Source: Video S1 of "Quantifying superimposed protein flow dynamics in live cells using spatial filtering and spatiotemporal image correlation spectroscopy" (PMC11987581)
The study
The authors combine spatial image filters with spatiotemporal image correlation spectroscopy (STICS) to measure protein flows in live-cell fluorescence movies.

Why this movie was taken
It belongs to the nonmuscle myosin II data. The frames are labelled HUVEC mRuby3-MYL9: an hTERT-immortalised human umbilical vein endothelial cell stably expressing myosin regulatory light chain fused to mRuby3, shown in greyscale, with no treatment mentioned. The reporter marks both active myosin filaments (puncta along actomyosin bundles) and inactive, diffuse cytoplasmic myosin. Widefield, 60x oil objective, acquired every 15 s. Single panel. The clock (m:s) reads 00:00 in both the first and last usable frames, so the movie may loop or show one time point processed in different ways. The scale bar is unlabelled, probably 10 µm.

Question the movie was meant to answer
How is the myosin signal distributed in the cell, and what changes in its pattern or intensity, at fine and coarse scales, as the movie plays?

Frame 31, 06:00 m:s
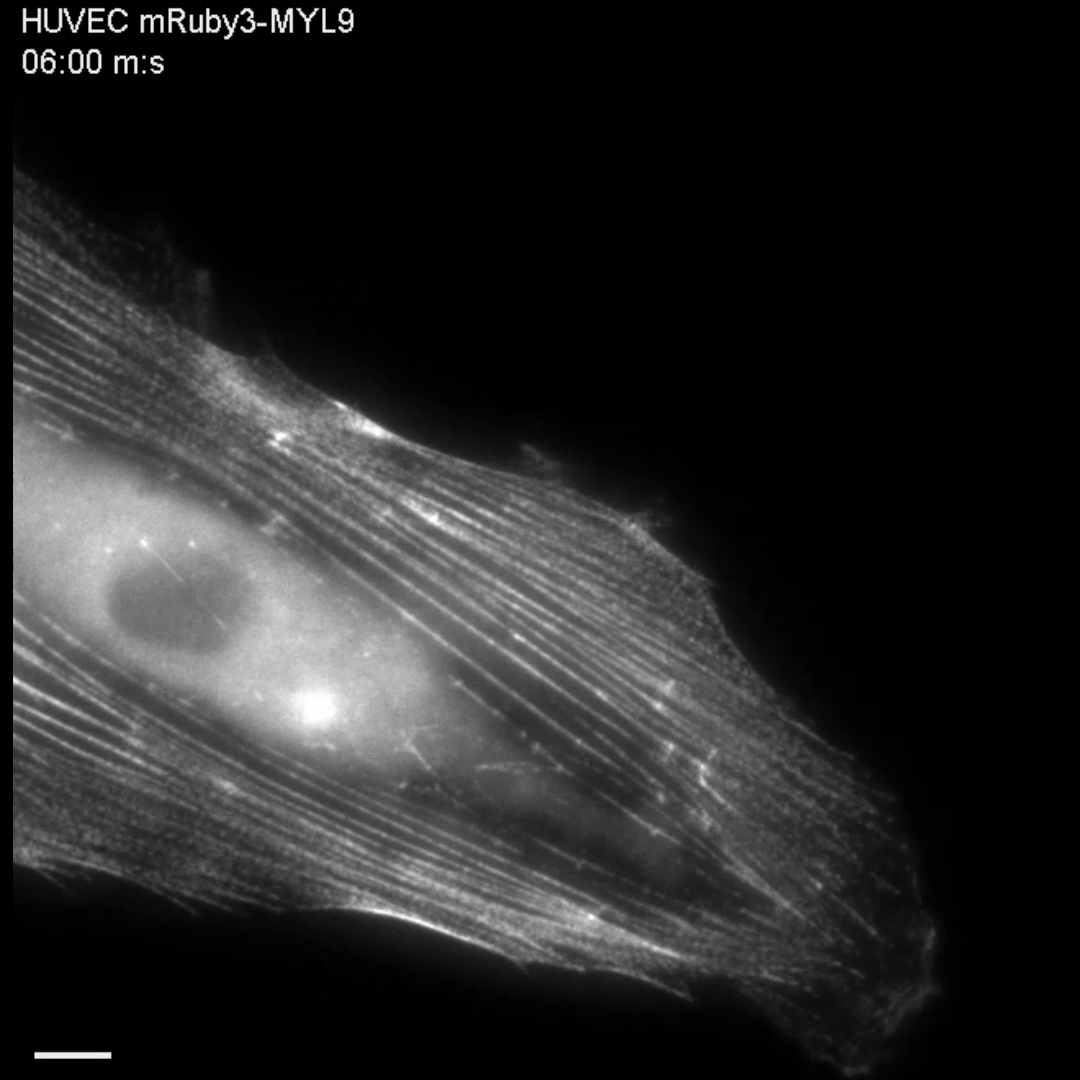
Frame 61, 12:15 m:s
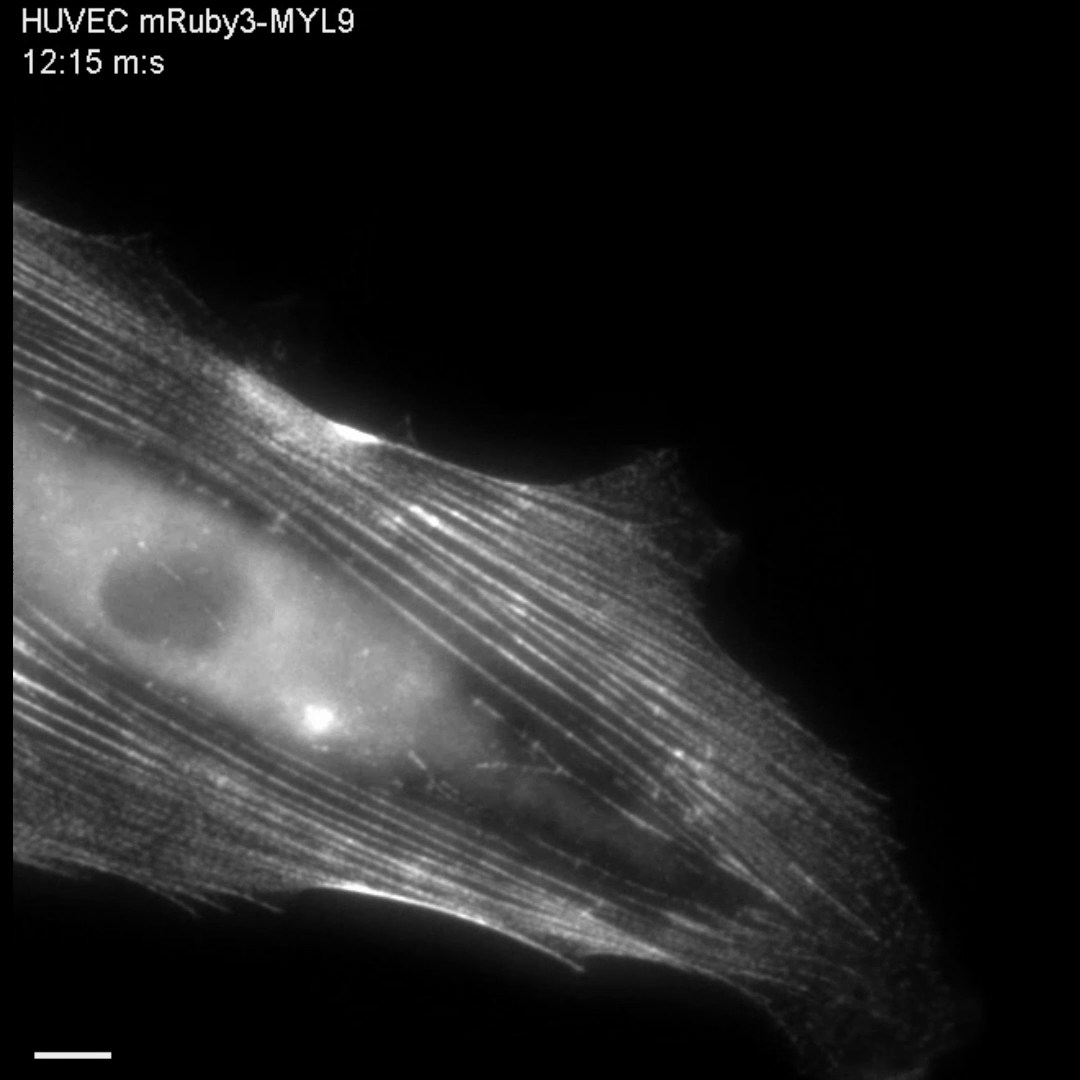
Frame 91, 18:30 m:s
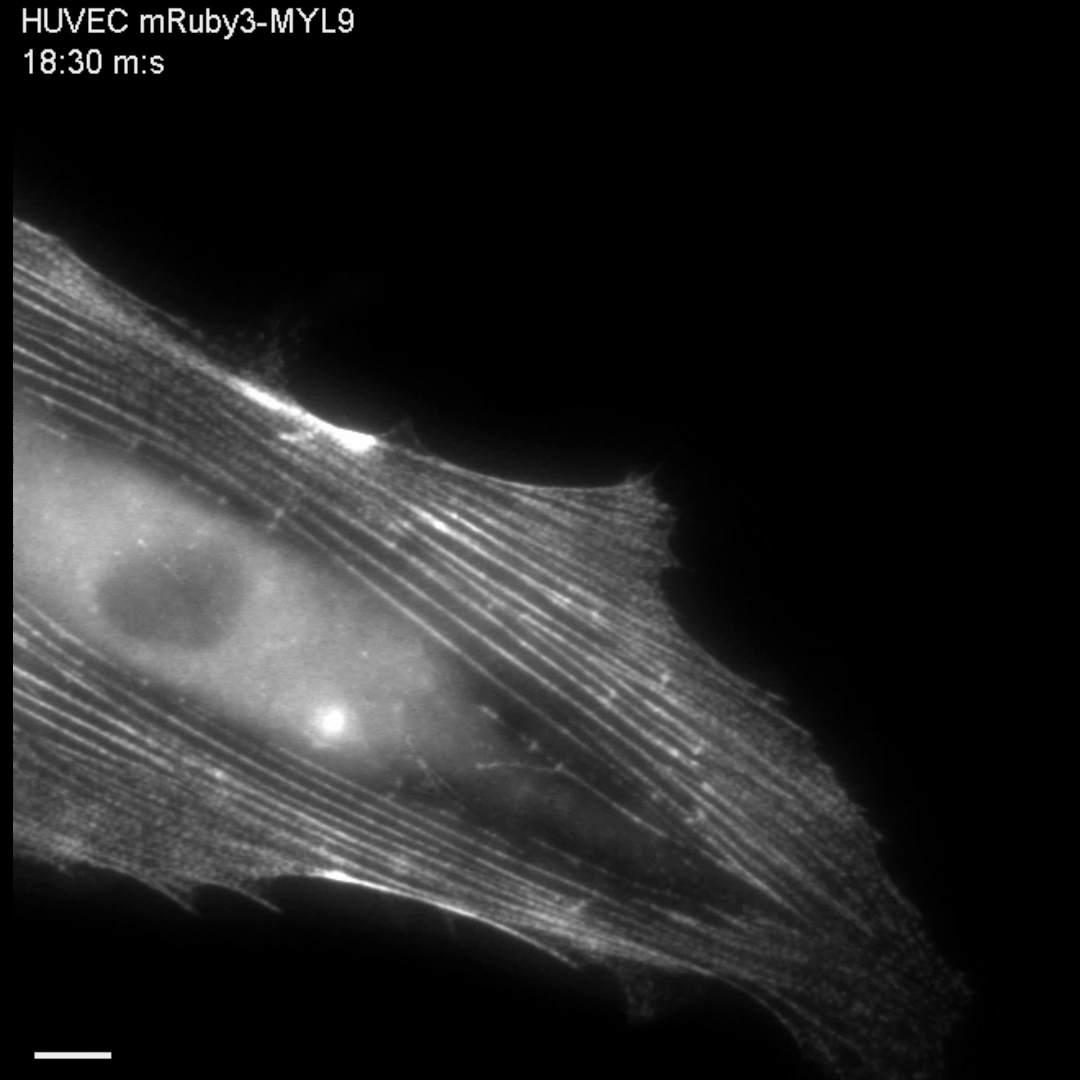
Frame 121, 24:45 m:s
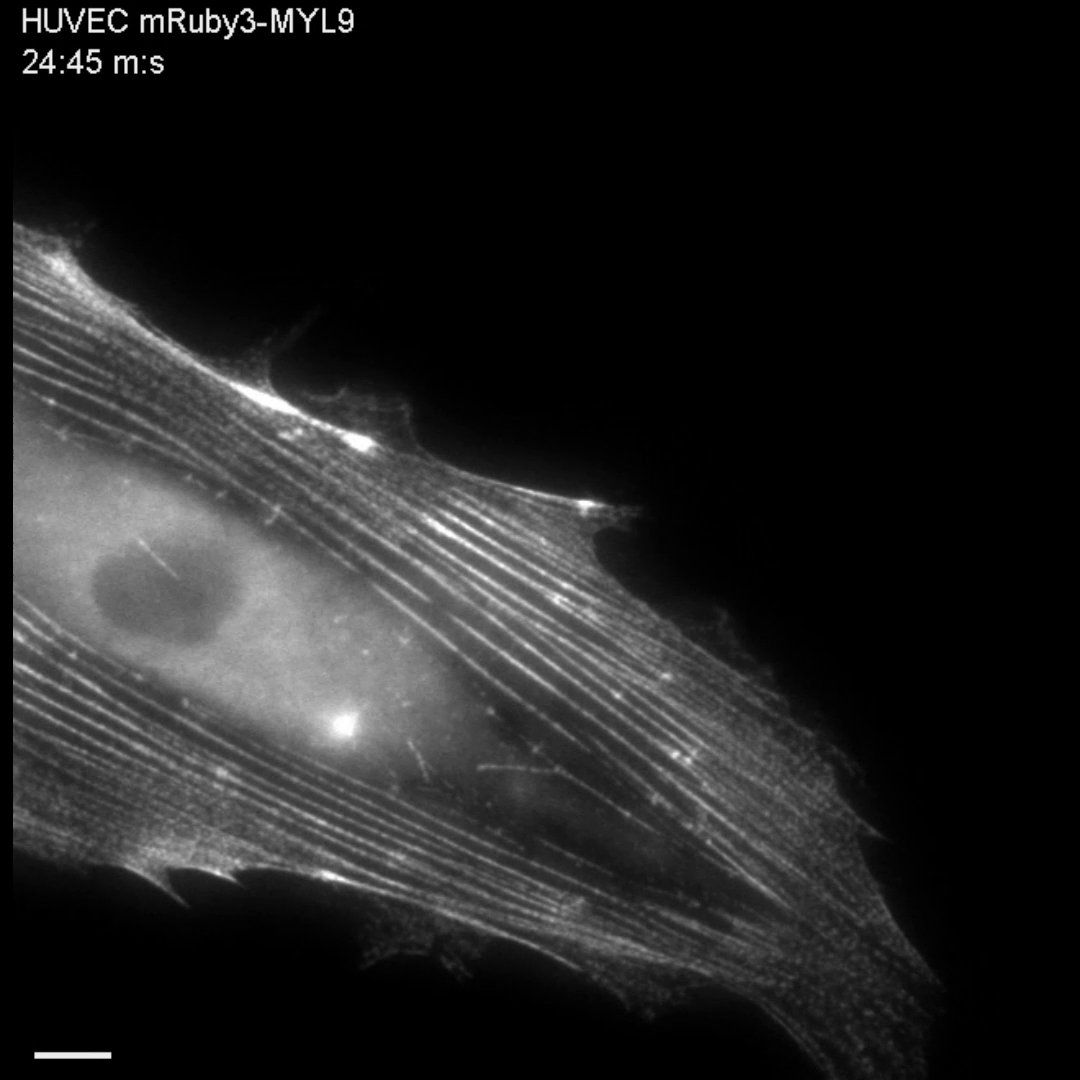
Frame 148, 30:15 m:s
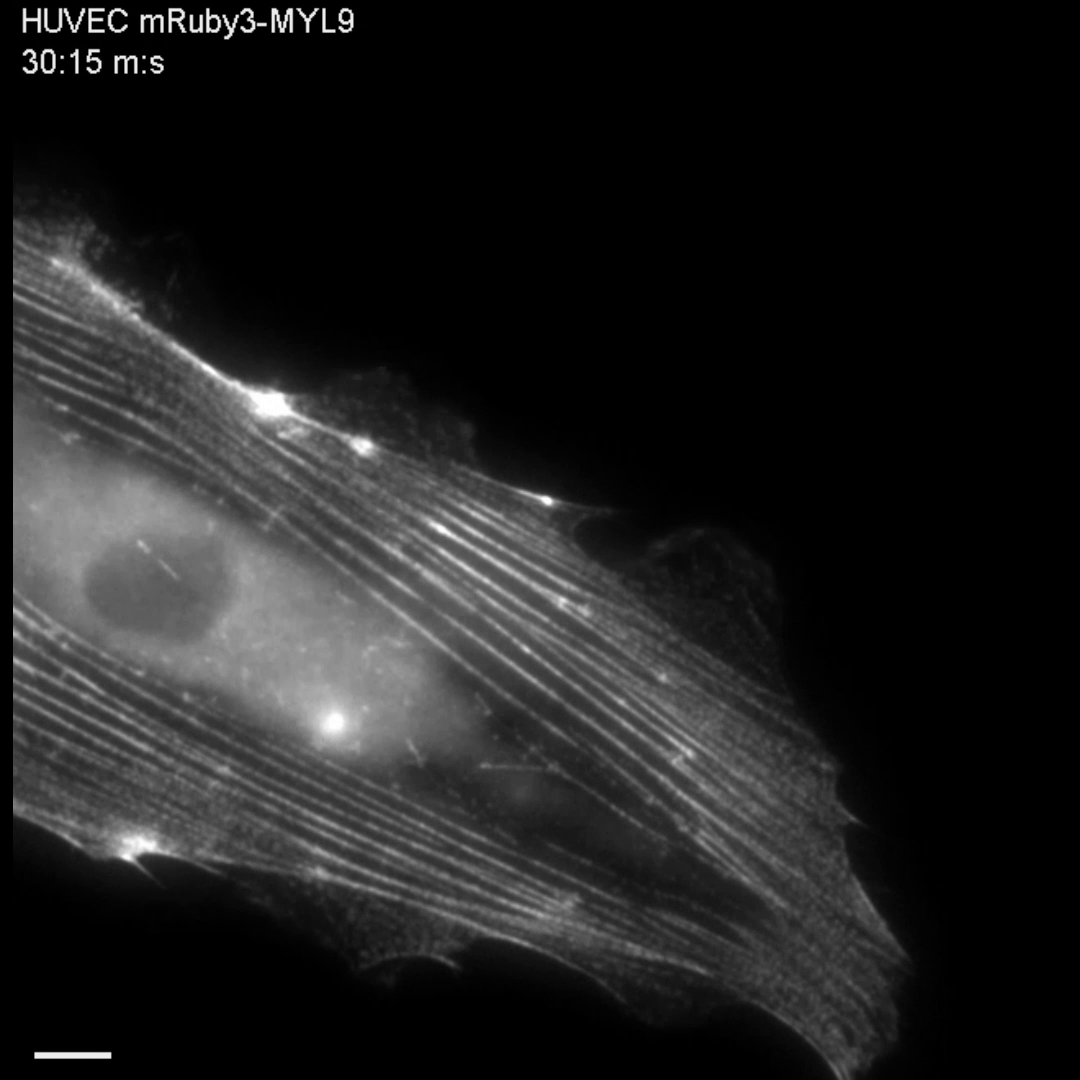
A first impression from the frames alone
A myosin pulse sweeps tipward through nearly stationary puncta, and a lasting MYL9 patch follows. The notes record a broad brightening, about 25% above its surroundings, that travels some 10 µm toward the tip at about 5 µm/min (bar taken as 10 µm). The puncta under it do not move tipward, so coarse and fine scales disagree. A bright patch then builds behind two edge points from about 20:30, and that margin retracts. Myosin filament assembly switching on and off in sequence would look like this, and Rho waves are known in other cells. The second pass of the movie outlines this region, so the authors probably noticed the pulse. Its link to the patch and the retraction is the less explored part. A passing change in thickness or focus remains possible.

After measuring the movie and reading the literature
Travelling myosin glow is the paper's own example
In one cell, a broad glow of labelled myosin sweeps toward the cell tip while the small myosin dots creep the other way, but the paper itself picked out and plotted this wave, and the movie cannot tell whether the dots load up with myosin or a diffuse haze passes over them.

The mechanism could not be decided: no volume marker, Rho sensor or inhibitor is available, no second myosin cell was among the movies opened, and the one pixel test of mechanism was inconclusive. What follows describes one pulse and one patch in one cell.

The observation is real. After duplicates are removed, a broad MYL9 brightening of 1.3-1.7 times its earlier level moves tipward along four of four lines at roughly 3-5 um/min, between about 16 and 20 min. Its crest stalls after about 8 um, while a weaker front reaches the later patch site. The puncta creep about 0.27 um/min the other way in three of three windows, so they are not carried by it. A patch then grows until about 27 min, and the margin there retracts 4.7 um, mostly after 22 min.

The pulse is the source paper's own demonstration. Section 2.4 describes it, and Figure 4 plots the same region with kymographs and STICS vectors at both scales; another movie shows the vectors. The authors presume that diffuse myosin binds existing filaments.

I tested that presumption. Gain on existing puncta should raise their contrast with the mean; a smooth haze should not. Three chosen boxes looked like haze, but unselected tiles did not agree: contrast rose to a median of 1.17, between 0.99 for haze and 1.35 for gain, and only 9 of 17 tiles lay nearer haze, or 5 of 10 with a later baseline. A mixture fits best, and neither pure reading is established. A 1.8 um outward bulge of the margin accompanies the pulse, so a thickness contribution remains possible.

The patch ends with strong punctate contrast, 2.23-fold for a 2.42-fold mean, though contrast lagged earlier. Myosin accumulation with local retraction is already known in this cell line with this reporter, where Rho activity rises first. Here the patch precedes its margin's movement by a few minutes in one case. Two observations oppose a simple causal chain: the neighbouring margin retracts without a comparable patch, and on the upper flank retraction comes before or with the brightening.

The finding is therefore genuine but published. What is left is a single unrepeated sequence and an open question about what the glow is made of. Imaging MYL9 with a volume marker, by TIRF, in several cells would answer it.

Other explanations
Binding of diffuse NMII to existing filaments (the paper's 'presumably'; the first reader's assembly reading): for, puncta do not travel with the pulse and 8 of 17 tiles fit gain; against, 9 of 17 fit haze. As sole cause 0.2.
Diffuse or thickness signal as sole cause: for, three boxes and the edge bulge; against, the tiling. 0.2.
New small unresolved filaments between puncta: would give intermediate contrast; not excluded. It is one form of the mixture.
Global focus change: neighbouring stress-fibre contrast is steady through the rise and the brightening travels; 0.03. Local lifting is not excluded.
Puncta carried tipward: refuted, 3 of 3 windows move the other way.
Duplicates, saturation, bleaching: duplicates removed; pulse region means reach about 106 of 255; whole-frame brightness only falls slowly.

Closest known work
PMC11987581 (source, opened): same pulse and opposite puncta drift in Fig. 4; the patch, margin motion and contrast test are absent.
PMC11378911 (opened, passages): nearest independent paper, same cell line and mRuby3-MLC reporter. Rho activity spreads from interior to edge before retraction, with propagating waves of Rho activity and edge retraction; MLC rises from retraction onset and peaks minutes after Rho, over 30 protrusion-retraction events. Same: myosin accumulation tied to retraction. Differs: here the patch begins a few minutes before the margin moves, in one event, after a lateral MLC pulse.
PMC13646499 (opened, passages): pulses and waves of the Rho contraction network in U2OS cells.
PMC7380942 and PMC7710677: abstracts only.
Left as new: one unrepeated sequence of pulse, patch and retraction, and an inconclusive contrast test.

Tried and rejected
Withdrawn: my first claim that the pulse is mostly haze. It rested on three hand-placed boxes; unselected tiles split 9 of 17 and 5 of 10.
Weakened: the patch as a positive control, since its contrast also lags its mean early on (x1.46 with x1.22).
Automatic correlation of Gaussian profiles gave inconsistent coarse velocities; peak-time regression was used instead.
Upper flank as a second case of patch before retraction: failed, the margin at x=320-360 moved from y 348 to 392 between 2.25 and 6.75 min, before or with a modest band brightening. An earlier box there was misplaced.
The margin left of the patch retracts after 25 min without a comparable earlier patch.
Ranking transient bright spots established no second travelling band. A sixth movie was refused.

